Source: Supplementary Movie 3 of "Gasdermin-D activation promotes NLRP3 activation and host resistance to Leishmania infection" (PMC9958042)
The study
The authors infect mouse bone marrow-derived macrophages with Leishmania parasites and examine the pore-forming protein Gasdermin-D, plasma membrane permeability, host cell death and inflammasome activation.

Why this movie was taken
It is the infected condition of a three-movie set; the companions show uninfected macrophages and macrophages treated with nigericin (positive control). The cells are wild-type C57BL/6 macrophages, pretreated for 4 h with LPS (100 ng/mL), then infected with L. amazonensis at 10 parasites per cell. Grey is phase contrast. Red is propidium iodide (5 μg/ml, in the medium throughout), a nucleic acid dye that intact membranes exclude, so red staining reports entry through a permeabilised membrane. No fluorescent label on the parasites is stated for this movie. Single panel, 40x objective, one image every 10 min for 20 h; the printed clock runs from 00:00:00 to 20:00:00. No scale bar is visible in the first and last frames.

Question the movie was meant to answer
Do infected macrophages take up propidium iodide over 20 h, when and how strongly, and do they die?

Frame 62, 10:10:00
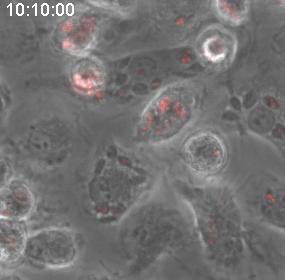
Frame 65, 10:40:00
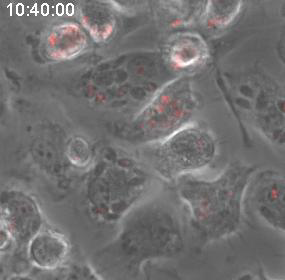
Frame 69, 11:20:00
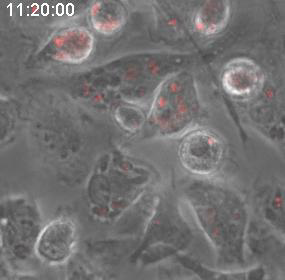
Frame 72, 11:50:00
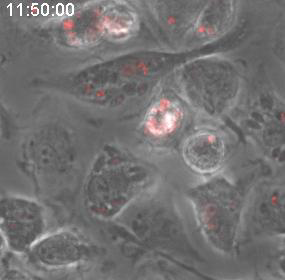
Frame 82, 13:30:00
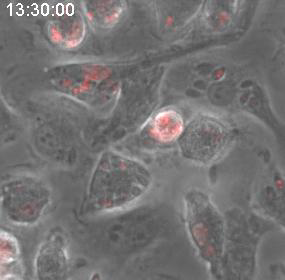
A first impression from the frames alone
Nuclear dye seems to follow stained bodies, not total parasite-like bodies: possible leak through phagosomes. Seen: the flat macrophage has several stained bodies and the clearest nuclear gain. The rosette macrophage has several bodies but only one clearly stained, and its nucleus stays clear until faint signal after 18:10. Flat cells without evident bodies stay nearly dye-free. In the flat macrophage, a stained cluster lies against the nuclear patch while it grows. Inference: dye taken up with fluid or damaged parasites could reach the cytosol and nucleus through a leaky phagosome, without a plasma membrane pore. Damaged parasites might instead trigger pores. Either would change how propidium uptake is read here. The comparison rests on very few cells.

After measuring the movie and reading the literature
Dye in macrophage nuclei: phagosome leak not shown
Two infected macrophages do differ as described, but with only seven cells to score, one of which held stained bodies for about seven hours with a clear nucleus, the movie cannot show that dye reaches the host nucleus from stained parasites or through leaky phagosomes.

The first reader compared two infected macrophages and suggested that host nuclear dye follows stained rather than total parasite-like bodies, perhaps through leaky phagosomes. No test of leakage is possible in this movie: there is no phagosome marker, nuclear counterstain, dye pulse or knockout, and only seven cells could be scored.

The cells are described correctly. The flat macrophage has a clear nucleus at 08:30 that rises from about 1 at 10:50 to 65 at 20:00. The rosette macrophage keeps one bright body and a nucleus near zero until about 18:10, then near the noise limit. Three of three flat cells without evident bodies stay clear.

Whether this is a rule is undecided. One infected cell speaks against it: the middle macrophage holds stained bodies while its nucleus is clear in all scored frames from 08:00 to 15:00, and gains dye only on rounding. Its bodies are dimmer than the flat cell's. The bottom-right macrophage gains a patch near 10:40; I first counted no stained body there, but it has one. Over seven cells the rank correlation is 0.49, 0.75 or 0.82 as that cell is scored 0, 1 or 2 (p 0.26, 0.067, 0.057); among the four infected cells it is 0.0 to 0.40. Most of the relation is therefore infected versus not visibly infected.

On mechanism, measured bodies in the flat cell brighten while the nucleus brightens, which argues against handing over bound dye but leaves unbound vacuolar dye untested. Nuclear signal rises fastest as a stained cluster arrives, which favours the leak, but a faint spot near noise comes earlier and video colour blur is large. Without any parasites, nine of about twelve unlysed nigericin-treated cells show similar dim patches at 20:00, and three measured ones rise slowly. The appearance does not require an infected phagosome, though nigericin may act differently. A free body is red in all ten frames where it is seen, so parasites can stain on their own.

I favour self-stained parasites plus slow host uptake from the medium; its route is inferred. The paper already reports weak dye in infected cultures, confined mainly to infected cells at 2 h, and credits Gasdermin-D. It does not score parasite staining, and its flow gate measures whole cells. The nearest opened paper separates phagosome rupture from plasma-membrane damage in tuberculosis infection. What stays useful is a caution: red here mixes parasite and host, and frame 61 copies frame 15.

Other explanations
A. Leaky phagosome delivers dye (about 10%). For: cluster approach at f66-68 with signal 1.0 to 13.0; bottom-right cell also holds a stained spot before or at patch onset. Against: 1 cell (middle), 7 h of scored frames with stained bodies and a clear nucleus, though its bodies are dimmer; bodies gain dye. Unbound dye in vacuole fluid is invisible here and not excluded.
B. Damaged parasites trigger plasma-membrane pores in their host (about 15%). For: 3 of 3 flat cells without bodies stay clear; rho 0.49-0.82 over seven cells; paper Fig. 2e and Supplementary Fig. 3b put PI mainly in infected cells at 2 h. Against: middle cell; no relation within the four infected cells; patches here begin near 10 h.
C. Overlying stained bodies or colour blur (about 5% for the whole flat-cell signal). For: blur at f68-78. Against: broad, steadily brightening patch at f97-121.
D. Rounding or dying (about 10% as the general cause). Fits the middle cell; the left cell also rounds as it rises (16.9 f97, 33.2 f118). Against: flat cell stays spread.

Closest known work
Nearest opened: PMC7210277 (passages), M. tuberculosis in THP-1 cells: galectin-3 reports phagosome rupture, ALG-2 plasma-membrane damage, and local PI influx accompanies ALG-2 events. Same question, right reporters, different microbe. Left as new: only the untested idea that PI enters from Leishmania phagosomes.
PMC9958042 (source, passages): PI tied to infected cells and GSDMD; no split by parasite staining.
PMC2684641 (passages): apoptotic and viable L. amazonensis promastigotes both enter macrophages; explains mixed body staining, not host nuclear dye.
PMC6687203 (passages): Leishmania GP63/LPG exit the vacuole by secretory traffic, not a dye leak.
PMC13248697 (not opened, search opening only): Group A Streptococcus perforates phagolysosomes.

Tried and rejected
Own errors found on recheck: bottom-right cell scored without stained bodies (it has one), so the claim that stained bodies are not needed is dropped; free body scored as turning red (stained whenever visible), dropped; first rank test (rho 0.49, p 0.27) depends on that count and is replaced by a check. Middle-cell span cut from about 10 h to the 7 h of scored frames. Mass balance does not test unbound dye and covers only some bodies. Contact timing is ambiguous. f61 rejected as a duplicate of f15. Other cells (left, granular centre 8.7 and 12.3, right-edge vacuolated cell) were not in the rank test because bodies could not be counted reliably or the cell is cut by the frame.

